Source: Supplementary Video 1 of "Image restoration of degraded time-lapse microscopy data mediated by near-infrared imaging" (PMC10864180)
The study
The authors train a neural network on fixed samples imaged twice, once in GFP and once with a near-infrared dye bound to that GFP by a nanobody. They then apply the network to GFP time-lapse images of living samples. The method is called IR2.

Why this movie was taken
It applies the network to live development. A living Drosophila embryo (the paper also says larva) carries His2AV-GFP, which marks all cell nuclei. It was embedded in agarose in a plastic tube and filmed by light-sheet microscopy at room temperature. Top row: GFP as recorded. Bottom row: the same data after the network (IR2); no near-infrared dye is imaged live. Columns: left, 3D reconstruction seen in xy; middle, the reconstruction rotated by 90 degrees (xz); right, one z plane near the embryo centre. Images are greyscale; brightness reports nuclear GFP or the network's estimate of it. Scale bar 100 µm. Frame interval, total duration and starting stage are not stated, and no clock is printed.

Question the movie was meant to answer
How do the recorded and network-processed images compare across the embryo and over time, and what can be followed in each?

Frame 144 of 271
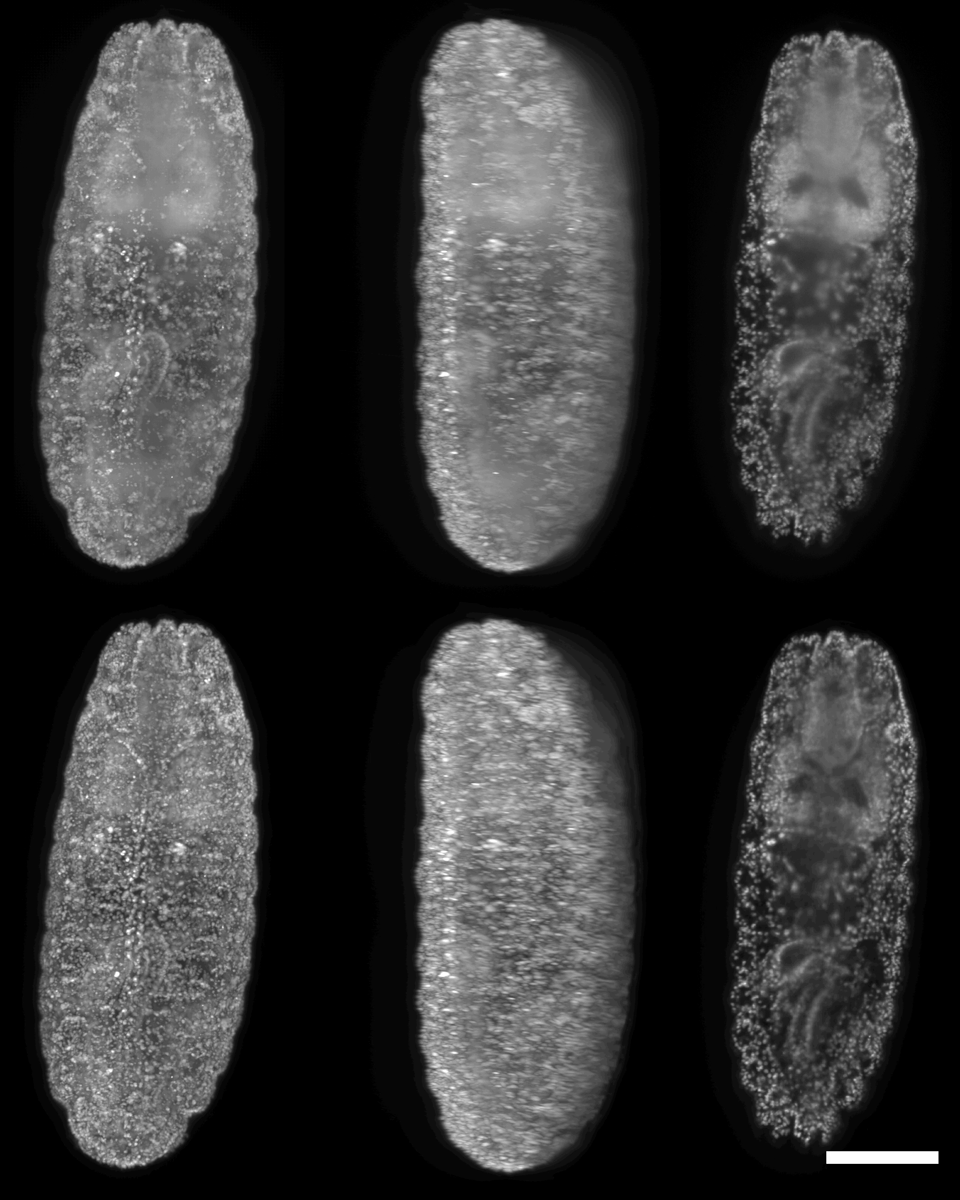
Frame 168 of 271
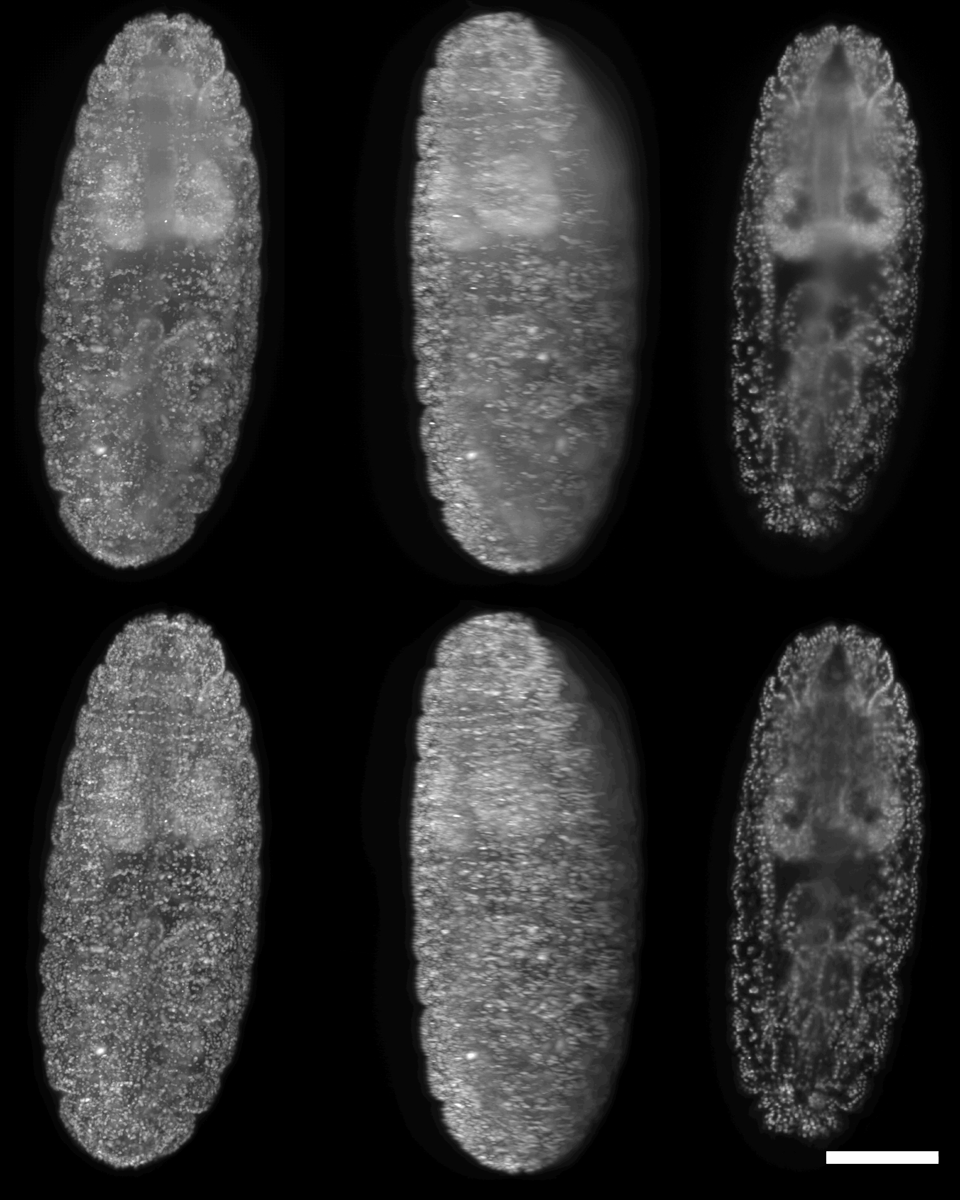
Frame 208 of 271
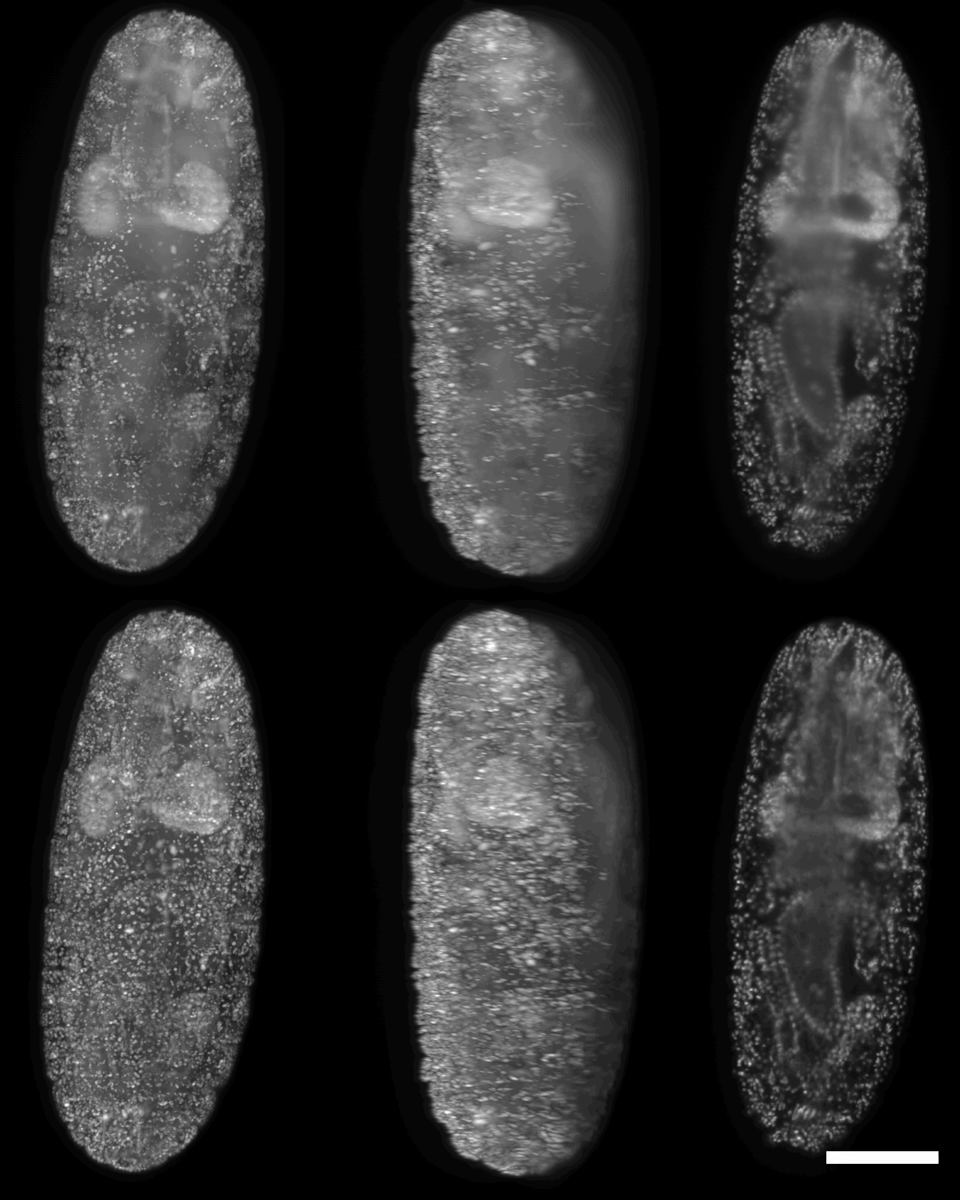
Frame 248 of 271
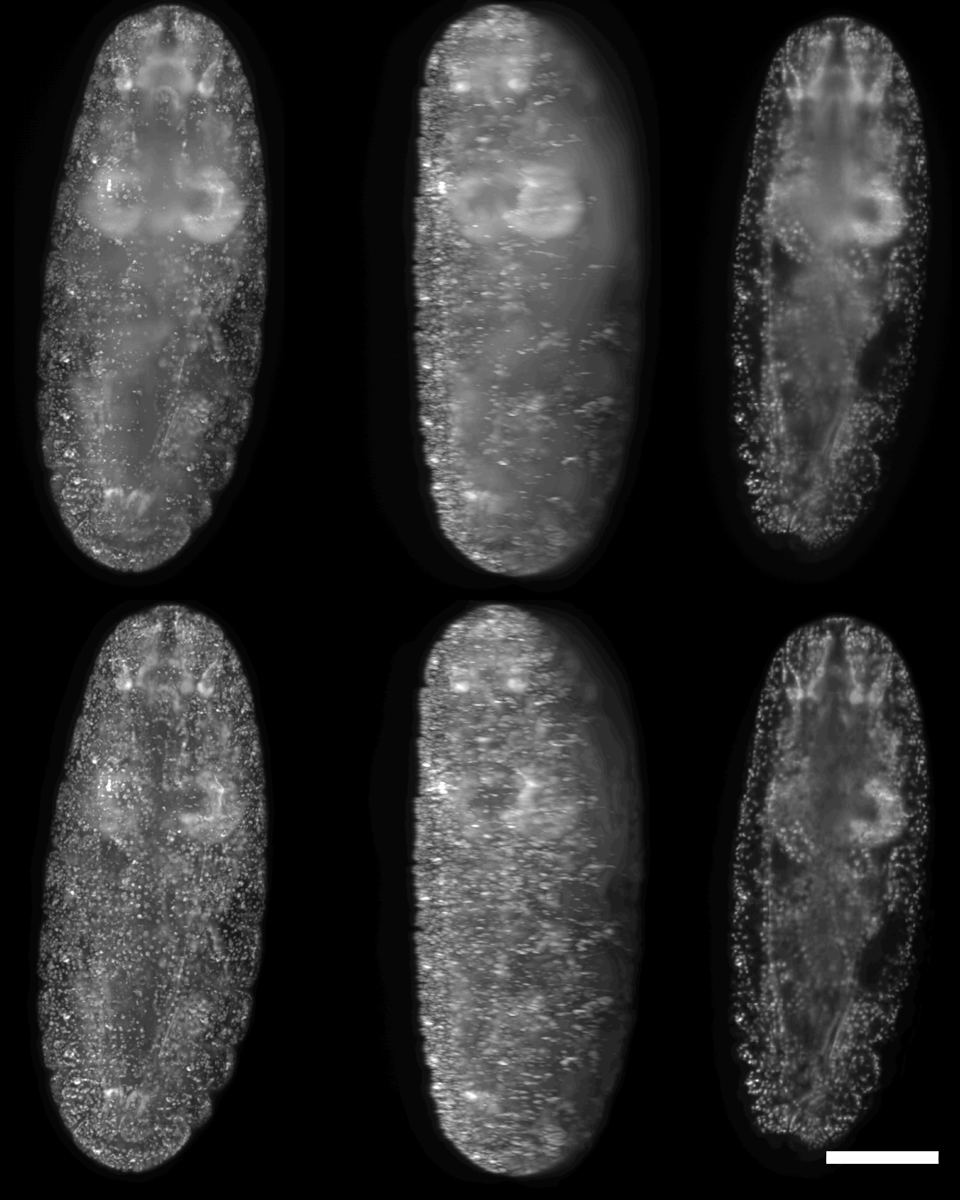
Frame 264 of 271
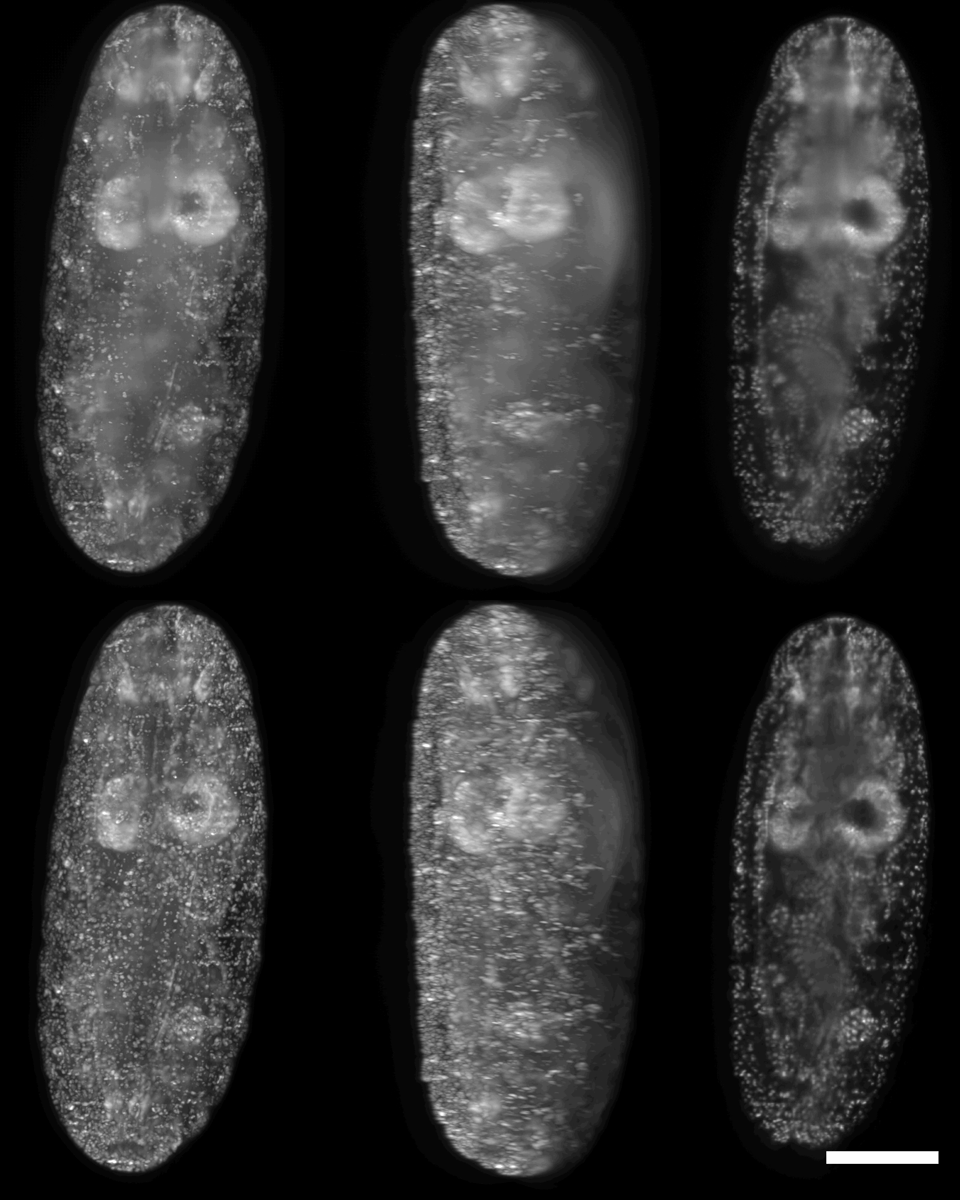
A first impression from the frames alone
A tight cluster of about a dozen exceptionally bright nuclei appears for one recorded moment and is gone in the next. Seen: at 226 a compact group of large nuclei outshines every other nucleus in the movie, in recorded GFP and in IR2, and lies near the near surface in the side view. It is not visible as a cluster at 218 or 233. Inference: the nuclei are probably polyploid yolk nuclei gathered and pushed outward by a gut contraction, with brightness raised by shallow depth. Internalised amnioserosa debris, haemocytes loaded with nuclear corpses, or gut cells briefly exposed are alternatives. Clustering, rather than random scatter, is the unexplained part: a peristaltic gut could concentrate yolk nuclei into one bolus.

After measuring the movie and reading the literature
Leftover bright nuclei briefly bunched near embryo gut
In one recorded volume late in fly embryo development, about ten unusually bright nuclei are bunched together over a loop of the gut; they are most likely leftover yolk-cell nuclei inside the moving gut, but neither their identity nor what bunched them was tested.

Missing evidence first: there is one embryo, no raw stack, no yolk or gut marker, and no way to follow a nucleus between volumes. Identity and cause are therefore inferred.

By late fly embryogenesis the yolk is enclosed in the midgut, and the gut and body move. The first reader saw a knot of bright nuclei and guessed that they were yolk nuclei gathered by a gut contraction. The knot is real, but frames 224-231 are copies of one volume, so it is seen in 1 of 26 volumes. About ten bright nuclei fill roughly 30 by 40 µm in recorded GFP, in side view and in IR2. Trunk pixels above 220 number 144, against 4 before and 23 after, with little background change. Six separable nuclei measure 4.1-6.7 µm, against a median of 3.2 µm elsewhere, with saturation.

The description needs narrowing. Dorsal-closure volumes hold as many bright pixels, the knot lies about 26-45 µm deep, and other late volumes contain fewer bright bodies.

Laid over the z plane, 9 of 10 marked nuclei project within or at the tip of a gut loop and 1 falls on its wall. Bright bodies lie between gut walls at 200 and in a right loop at 216 and 232; the paper's own 20 hpf section shows the latter, unremarked. Yolk nuclei in the lumen are thus the leading reading, at about 60%.

Three results weaken it. At 200 at least three similar bodies lie outside that loop, near the brain, so corpses or other cells remain possible. The one z plane is deeper than the knot, so containment is by projection. And depth does not fully explain brightness: deeper bodies are dimmer overall (rho -0.56; -0.42 without this volume), yet one 88 px deep at 232 still saturates.

The contraction is untested. Larval midgut contracts about ten times a minute, while volumes are about 40-48 minutes apart by alignment to Fig. 4. Passage of a yolk remnant, body movement or chance bunching would look the same.

The nearest paper opened, PMC9275821, shows muscle constriction pushing yolk between gut chambers; PMC9281564 reports that the yolk mass disappears as digestion begins. What remains is one unmarked snapshot of bunched nuclei, absent from the figures viewed, including Supplementary Fig. 10. It is of low interest unless repeated with markers at faster sampling.

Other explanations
1. Corpses (amnioserosa or other) in macrophages or free: about 17%. For: compact bright nuclei, and bright bodies outside the gut at 200. Against: the cluster follows a gut loop, and about 10 volumes (roughly 7-8 h, inferred) separate it from the end of dorsal closure. No death marker.
2. Gut-wall, caecal or proventricular nuclei turned into view: about 13%. For: 1 of 10 falls on the wall and the group is at the anterior tip of the loop. Against: identifiable wall nuclei are small, dim and in rows.
3. A fixed group of other large nuclei (garland, fat body, salivary gland): about 7%. Against: no such group at this site in neighbouring volumes; but a group lost by movement or depth cannot be excluded without stacks.
4. Artefact: about 3%. IR2 invention excluded (in raw GFP); frame-wide gain change not supported (medians 94, 94, 100); rendering and saturation may exaggerate contrast.

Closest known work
Nearest: PMC9275821 (opened at passages). Same: the midgut lumen encloses yolk and muscle constriction forces yolk into another chamber. Differs: earlier stages, yolk mass, optogenetic M1 activation, no individual late nuclei.
PMC9281564 (opened at 'yolk'): yolk mass disappears as digestive function starts; no nuclei or tracking.
PMC2933646 (opened at passages): larval midgut junction contracts 10.7 ± 3.1 per min; no yolk nuclei.
PMC10449164 and PMC11977022, opened at passages: no late yolk nuclei in them. PMC5843246: no match for 'yolk'.
Left as new: only one unmarked snapshot of about ten bunched bright nuclei. Ten searches (12-14, 18-20, 25-27, 32) returned no such description. That yolk nuclei are polyploid and enclosed by the midgut is textbook knowledge recalled, not sourced here.

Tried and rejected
Eight frames as eight observations: rejected, one volume. Same cluster at 216: rejected. IR2 artefact: rejected. Depth alone explaining brightness: not supported. Local-density count: uninformative because touching nuclei merge (8 at 224 but 10-12 at 80 and 120). z-plane blob detector: missed the visible spot at 224 and body at 232, so its nulls are not used. The deep-body detector of a check merges close nuclei (6 cluster detections, not 10), can mis-pair views by y alone, and put one match outside the embryo at 232; it is used only for depth and brightness. An earlier draft's statement that the amnioserosa was 80-100 min in the past was wrong; about ten volumes separate them.

